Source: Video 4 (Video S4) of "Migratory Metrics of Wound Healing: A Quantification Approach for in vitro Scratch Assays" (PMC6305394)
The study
The authors scrape a straight line through confluent monolayers of cultured cells with a 200 µl pipette tip, film them live, and use image analysis to measure each cell's displacement, velocity and number of nearest neighbours, in order to describe how the cells migrate.

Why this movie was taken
It shows one of three high grade serous ovarian adenocarcinoma lines, A4, with serum in the medium; companion movies show A4 without serum and the other two lines, OVCA420 and OVCAR3. Single panel, labelled "A4_Serum", with black borders at the sides. The image is greyscale and no fluorescent marker is mentioned. Mitomycin C, a proliferation inhibitor, is listed for the serum-free movies; whether it was used here is not stated. Leica TCS SP5, 10X objective, 37°C, 5% CO2; the protocol gives one image every 30 min. The printed clock runs from 0 to 16 h. Scale bar 500 µm.

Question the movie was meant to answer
How do A4 cells behave after a scratch when serum is present, and do they move singly or as a group?

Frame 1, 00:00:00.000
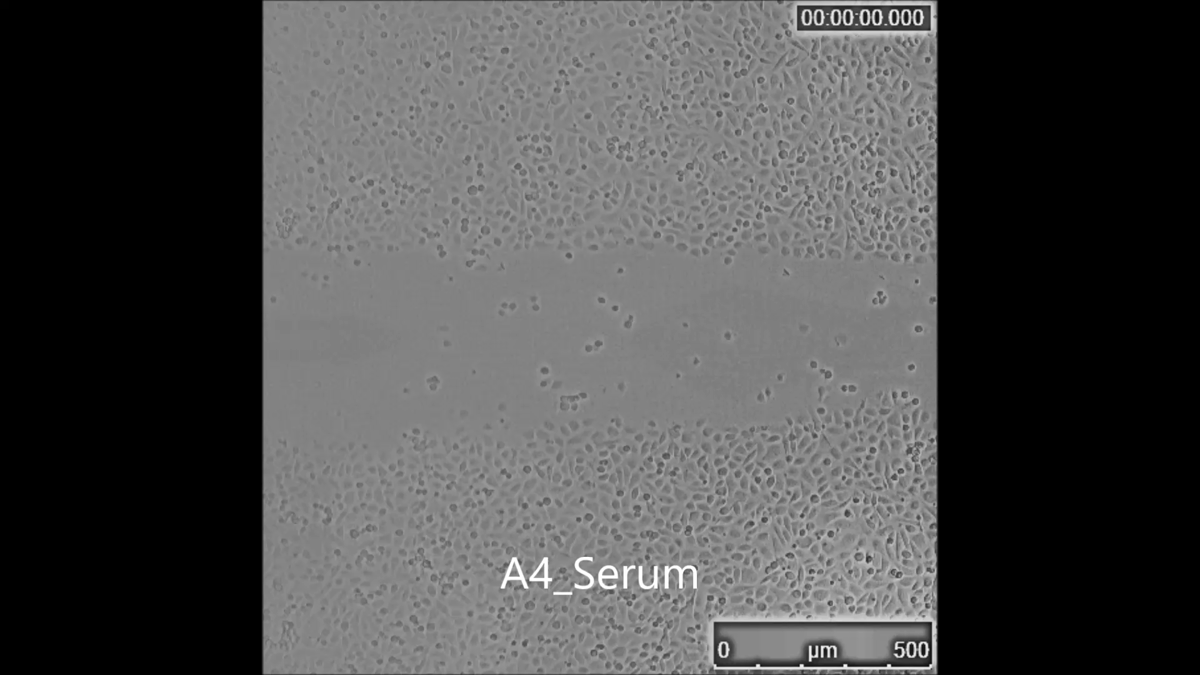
The system is a confluent sheet of A4 ovarian carcinoma cells, cut in two by a pipette tip. In sheets like this, crowding limits each cell's movement, and cell-cell adhesions, where present, couple neighbours. From work on other epithelia, a scratch removes contact on one side, and edge cells respond through Rac- and Arp2/3-driven lamellipodia, new integrin adhesions and actomyosin contraction. Serum supplies growth factors and lysophospholipids that promote motility, plus adhesive proteins such as vitronectin and fibronectin. The test is whether A4 cells then advance as a linked front, pulling followers along, or break away individually. Division could also help fill the gap, since it is unstated whether mitomycin C was used.

At time zero the wound is fresh and the response has barely begun. The two fronts face each other across roughly 300–450 µm of bare substrate, and most edge cells are compact, without obvious broad lamellipodia at this magnification. Behind them, cells are tightly packed, polygonal to spindle-shaped, with local alignment in places, suggesting a sheet that is not uniformly cobblestone. The rounded cells in the gap are probably scraped loose, so they should not be read as migrants. Those over the sheet could be loosely attached, dying or mitotic; one unlabelled frame cannot separate these.

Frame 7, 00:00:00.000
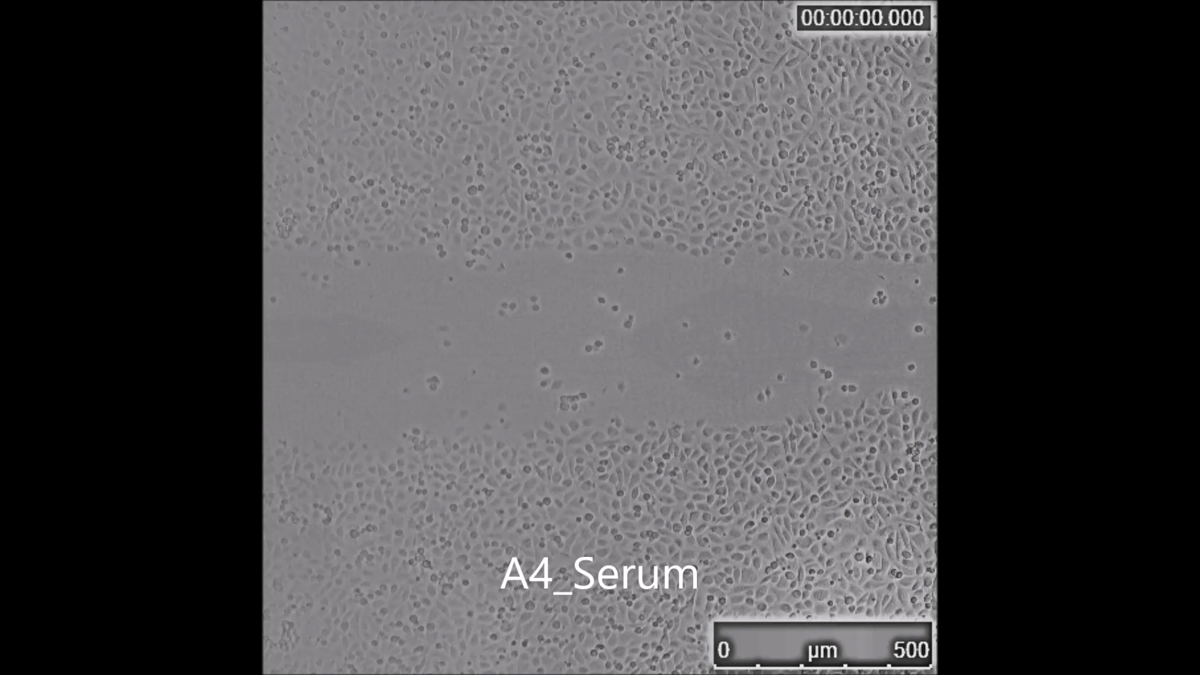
The A4 sheet has not changed, because no biological time has passed: the clock still reads zero, and every edge cell, spindle-shaped cell and loose rounded cell keeps its place and outline. This is the same time point held on screen, so the stillness cannot be read as a lag before migration, as firm adhesion of the rounded cells, or as a lack of response to serum.

It does leave a clear baseline for what follows. The lower front already bulges into the gap at one end, with a few cells just ahead of it, so that unevenness was left by the scrape or arose before imaging began. Later protrusions there should be judged against this starting shape before they are called leader-led fingers or single-cell escape.

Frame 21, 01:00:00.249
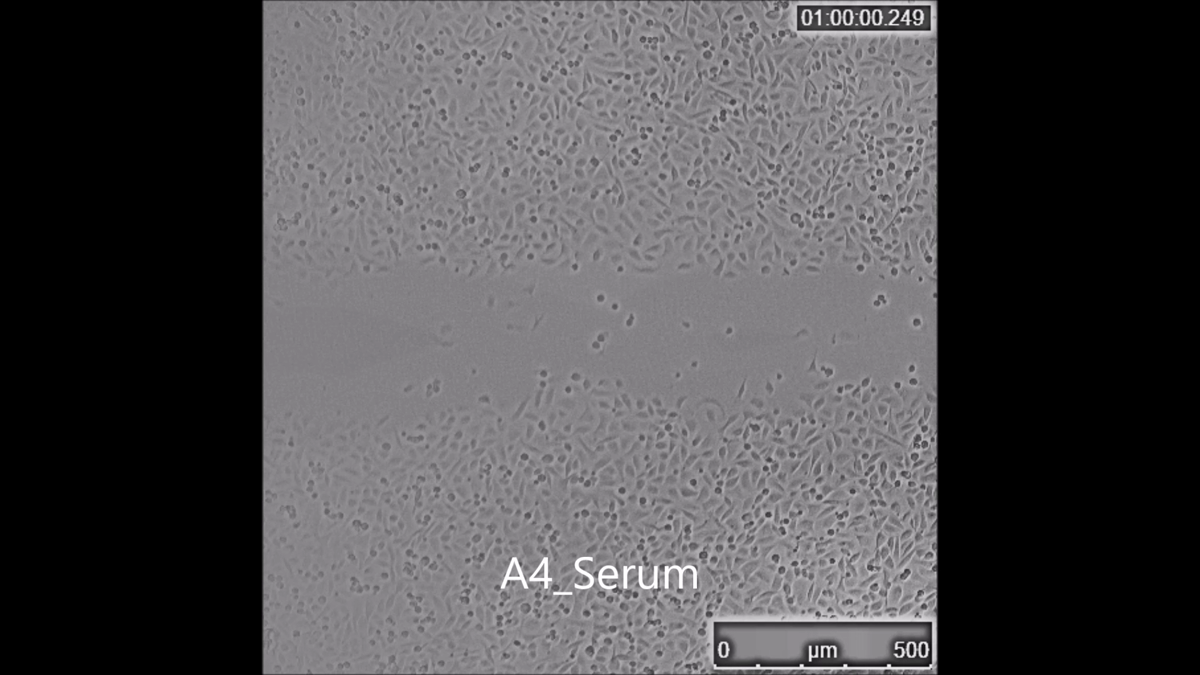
The A4 cells are already migrating, and both fronts have moved into the wound by roughly 40–60 µm in many places within an hour, while several rounded cells in the gap hardly shift, so this is not field drift. Division alone is unlikely to open that much new territory so fast; spreading and crawling, perhaps helped by release from crowding, are more plausible. Crescent-shaped edge cells and a broad, arc-like lamella on the lower front fit Rac/Arp2/3-driven protrusion, though nothing here reports those proteins.

Cells well behind the edge also become more spindle-shaped and variably oriented, so the response reaches beyond the first row, and junctions there may be loose. The fronts still move as dense populations.

Some scraped cells in the gap meanwhile re-attach: cells that were round at time zero have flattened or drawn out processes, so they are alive and gripping the substrate, while others stay round. The few tapered cells just ahead of the lower front, without visible neighbour contact, stand within a few tens of micrometres of where rounded cells lay at the start. They are therefore probably resettled cells rather than escapees from the sheet, and the gap is being seeded from inside as well as invaded from its edges.

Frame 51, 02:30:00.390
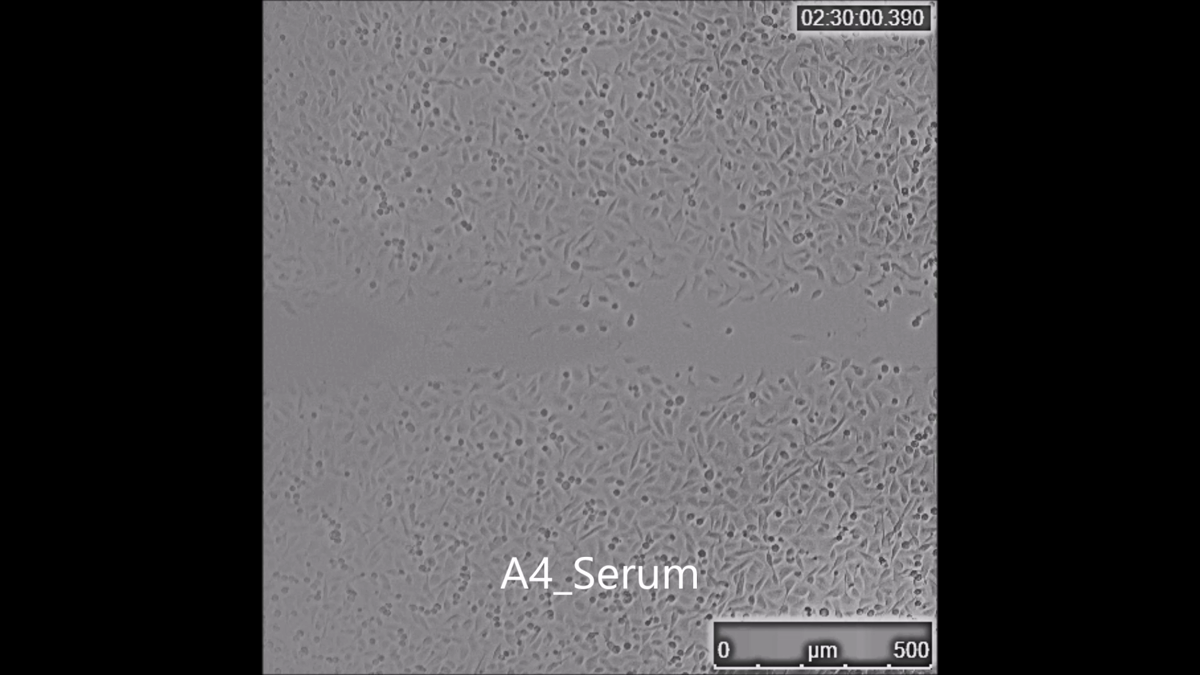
The A4 cells keep closing the wound, but more slowly than in the first hour. Each front gains roughly 45–55 µm in 90 minutes, about 30 µm/h against about 50 µm/h at first, narrowing the gap to about 150–215 µm in most places. The early burst probably included the one-off spreading of compact edge cells, leaving crawling to carry the later advance. Several rounded cells in the gap stay put and the upper front has now reached some of them, so this is real advance over the substrate.

The upper front is loosening: crescent and spindle cells at its rim have bare substrate between them, while the lower front stays denser. A shared direction without obvious continuous contact suggests loosely coupled migration rather than a tightly joined sheet. Crowding behind and contact inhibition of locomotion could bias cells toward open space, with serum probably sustaining motility. A flattened cell alone in the gap changes shape but makes little net progress, which fits that idea.

The tapered cells ahead of the lower front no longer stand out, as the population has caught up with them and absorbed them. Deeper cells form slanted spindle arrays, so their alignment is not simply toward the wound.

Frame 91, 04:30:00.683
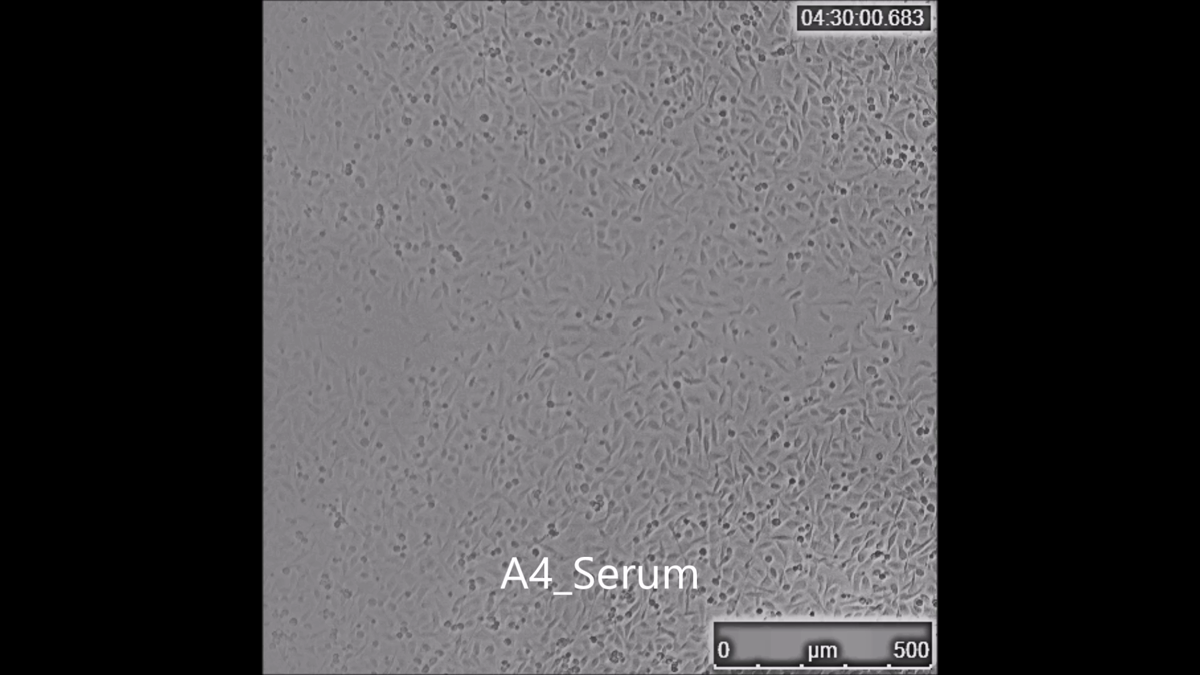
The A4 cells have largely closed the wound. The fronts kept advancing at roughly 35 µm/h each and met along the middle by about 4 h, when a bare strip up to about 100 µm wide still remained toward one end; by 4.5 h only patches are left where contrast allows judgement. Closure is by mixing rather than a clean join. Elongated cells reached into the last of the gap first, lying somewhat more often along it than across it, and the former wound now holds sparse, variably oriented spindle and crescent cells with bare spaces between them. Its cell density is about 70% of that in the flanks, which have themselves thinned by about one eighth since the first hour. This favours loosely coupled crowd migration, with cells spreading out from a denser reserve.

Some rounded clusters a few hundred micrometres behind the lower front barely shift while flatter cells around them rearrange. If they are attached to the sheet, it is not sliding forward as one block. Staying rounded for two hours also makes an ordinary single mitosis less likely for them, though death or weak adhesion remains possible.

Behind the lower front, one group of spindle cells now points across the wound, perhaps aligned by forward movement. Contact inhibition of locomotion should now remove the outward bias, although motility itself may continue.

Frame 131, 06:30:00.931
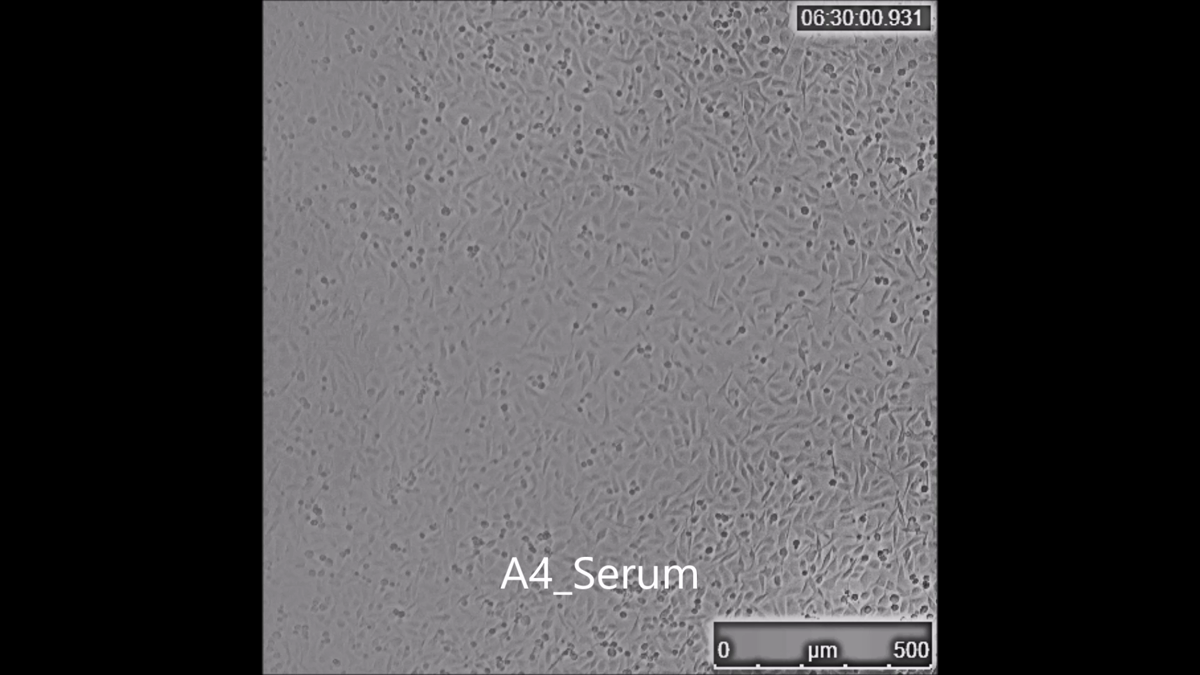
The A4 population has moved from closing the wound to filling it in. Flat cells have spread into most of the bare spaces of the former gap, whose density has risen to about 85% of the flanks', so cells are probably still redistributing from crowded to open areas. Division could contribute, but no clear division can be followed here.

Meeting has not frozen the cells. Flat cells across the field change place and orientation so much in half an hour that few can be tracked, most completely in the former wound, which suggests that serum-supported motility persists after the free edge is lost. As they settle, elongated cells in the former wound begin to lie across it about twice as often as along it. They could keep the direction of the two incoming streams, or align with neighbours on either side; whether their paths keep a direction cannot be judged without tracking.

Behind the lower front, some rounded clusters hold position for the whole two hours while spindle cells rearrange around them, strengthening the case against block-like sliding. Nearby, slender strands over 100 µm long appear and then cross or shift. They could be stretched cells or several cells end to end, and do not settle into a cobblestone epithelium.

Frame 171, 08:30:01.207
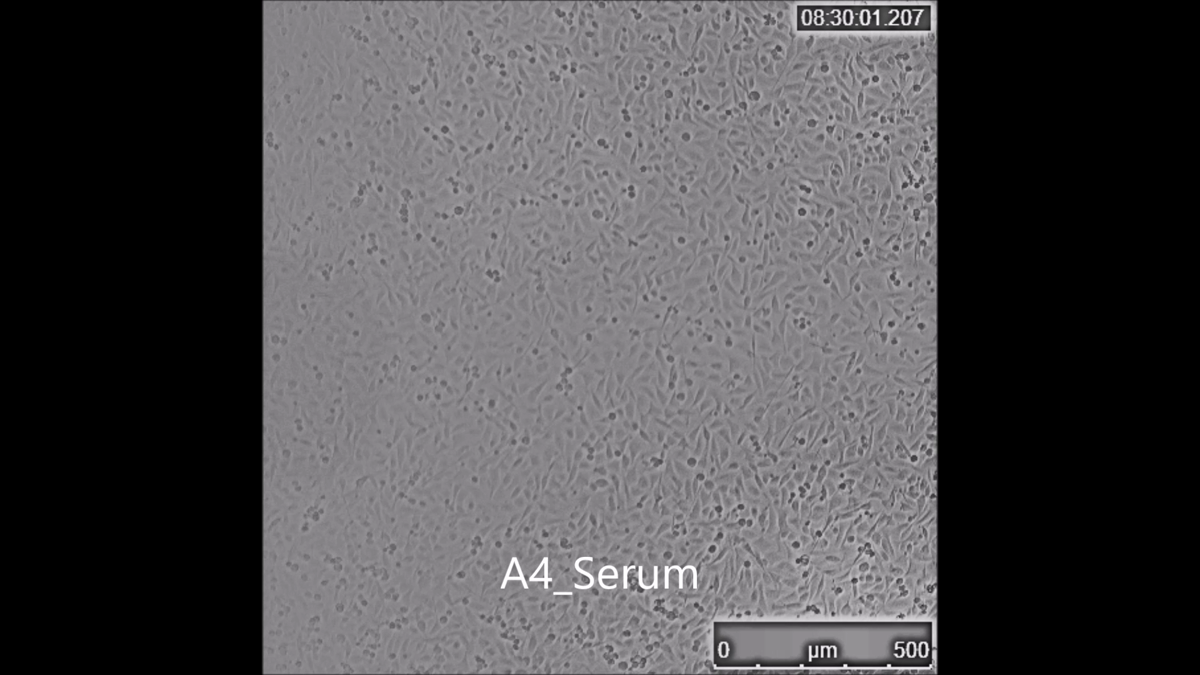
The A4 cells have nearly erased the density difference left by the wound: flat and spindle cells now fill its former bare patches to over 90% of the flanks' density, and the old fronts are hard to locate, although small open spaces remain. Continued spreading and dispersal from the flanks could explain this; division could add cells, but none can be followed through it.

The cells keep exchanging places and turning, so filling the gap has not brought arrest by crowding. Behind the former lower front, the spindle group pointing across the wound persists for about half an hour, then gives way to mixed orientations. In the former wound as a whole, however, elongated cells still lie across it more often than along it, about 40% against 25%, so a weak directional bias outlasts the free edge even as individual groups turn over.

Slender strands also come and go within half an hour, and some now cross the former wound. This favours transient stretching or brief alignment over a stable network, consistent with weakly coupled, motile cells. Some rounded clusters well behind the old lower front still hold position, so the population is not drifting as one sheet.

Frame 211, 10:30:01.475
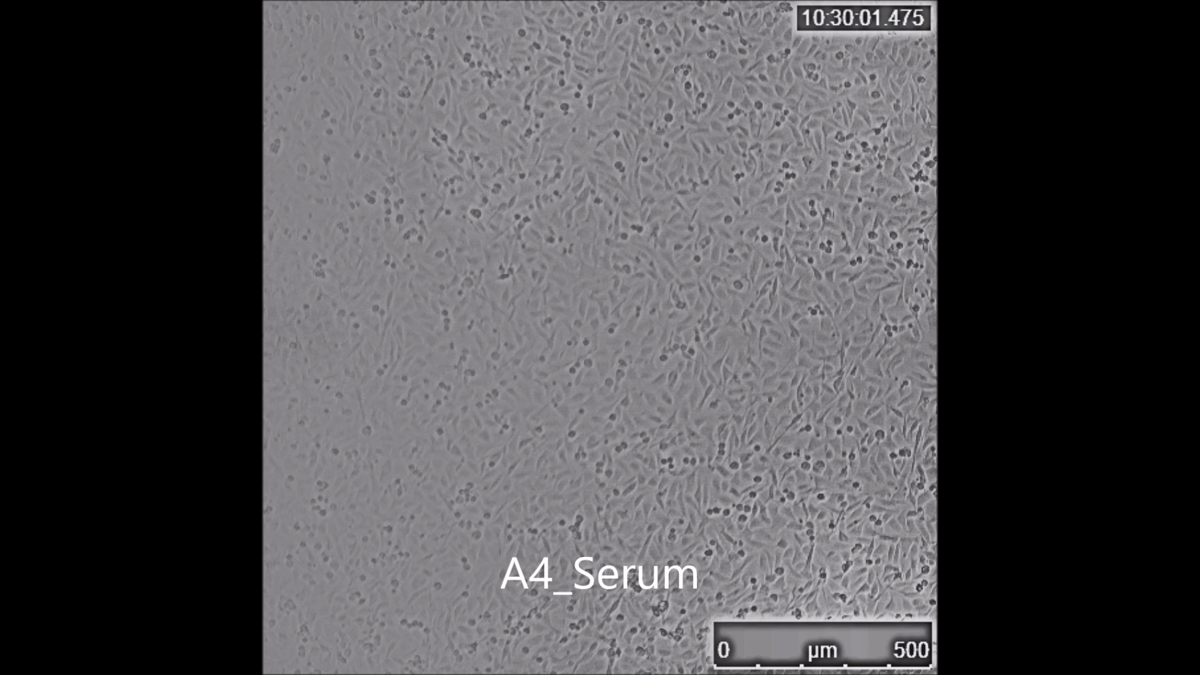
The A4 population is now in a motile steady state: the wound is closed, no front remains, and cells keep reshuffling in a nearly confluent layer. Flat cells occupy most of the former gap, and only small pale openings appear and shift. Spindle cells still change neighbours and angles within half an hour, so any contact inhibition is not strong enough to stop movement. Serum probably sustains the turnover of protrusions and adhesions behind it, although only the serum-free companion could test that.

Behind the old lower front, a compact cluster of rounded cells stays within a few tens of micrometres but opens into a short row by 10:30. Such clusters therefore hold position only approximately, which refines my earlier notes. Their members are probably weakly attached and jostled by crawling neighbours, with no consistent flow sweeping them away.

Slender strands near the old lower front still shift without forming a stable network. Division remains possible, but none can be followed securely.

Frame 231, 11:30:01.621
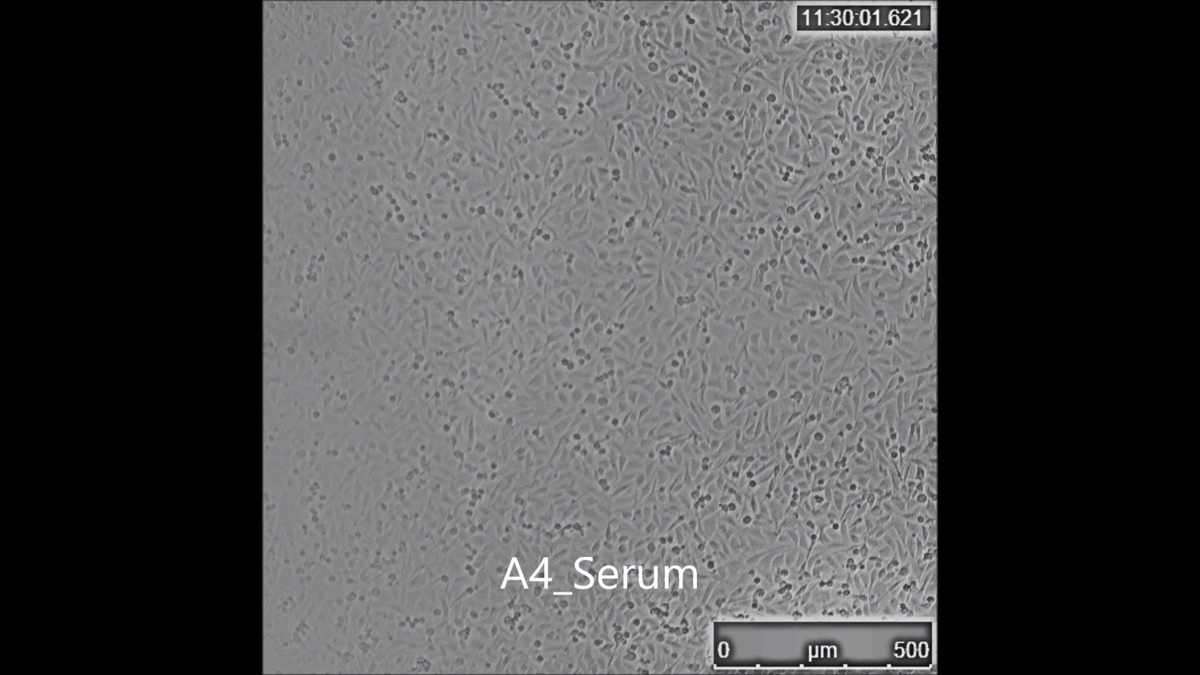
The A4 layer stays closed and keeps reshuffling. Spindle cells change neighbours and angles within each half hour, yet in the former wound they still lie across it more often than along it, so the weak bias left after closure survives the exchange of cells. Serum-supported turnover of protrusions and adhesions probably continues without a free edge to drive it.

Behind the old lower front, the short row of rounded cells lasts until 11:00 and then breaks into small clumps by 11:30, each within a few tens of micrometres. Some bonds therefore hold for at least half an hour, yet crawling neighbours can probably pull such groups apart.

Near the old front, a large, smooth round cell appears by 11:00 where none was obvious before and remains at 11:30, when another occupies the approximate place of an oval cell. This could be mitotic rounding, making division a realistic contributor. But no daughters are visible, and detachment or a loose cell settling there would look similar.

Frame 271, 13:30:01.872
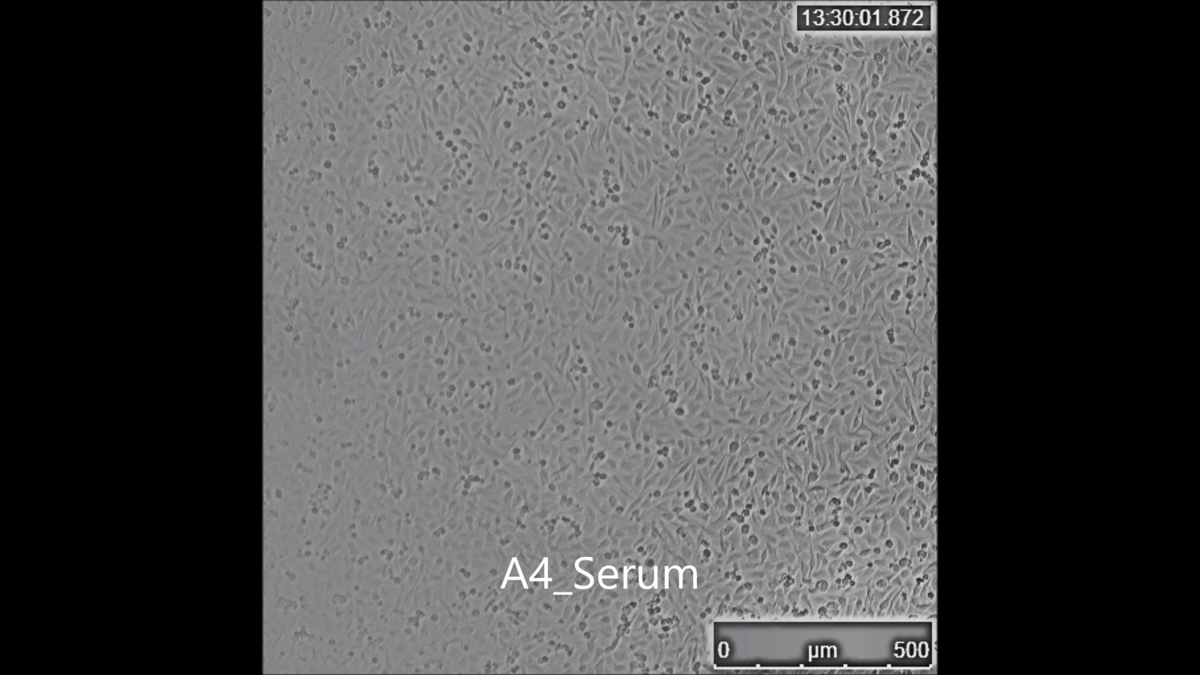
The A4 layer stays closed and motile, with no return of a front. Spindle cells regroup into short slanted arrays that rearrange within half an hour, and a tapered strand behind the old lower front fades within an hour. Weak or short-lived junctions, with ongoing turnover of adhesions, would explain this continued neighbour exchange at near-confluence. Even so, elongated cells in the former wound lie across it about three times as often as along it, so neighbours probably align one another as they pass.

Two small clusters of rounded cells behind the old lower front stay in almost the same places for all two hours while crawling cells reorganise around them. Bonds within such clusters can therefore outlast the breakup described earlier. Rounded cells also become more numerous in the lower flank, by roughly half.

Both large smooth round cells near the old front now look like dividing cells. The one that rounded up from an oval shape is replaced by a touching pair of smaller round cells by 12:00. The other, or a similar round cell about 20 µm away, becomes a short two-part body by 12:30 that is no longer visible at 13:00. Division within an hour or so of rounding is the simplest reading, though cells drifting together could mimic it and no flattened daughters can be followed.

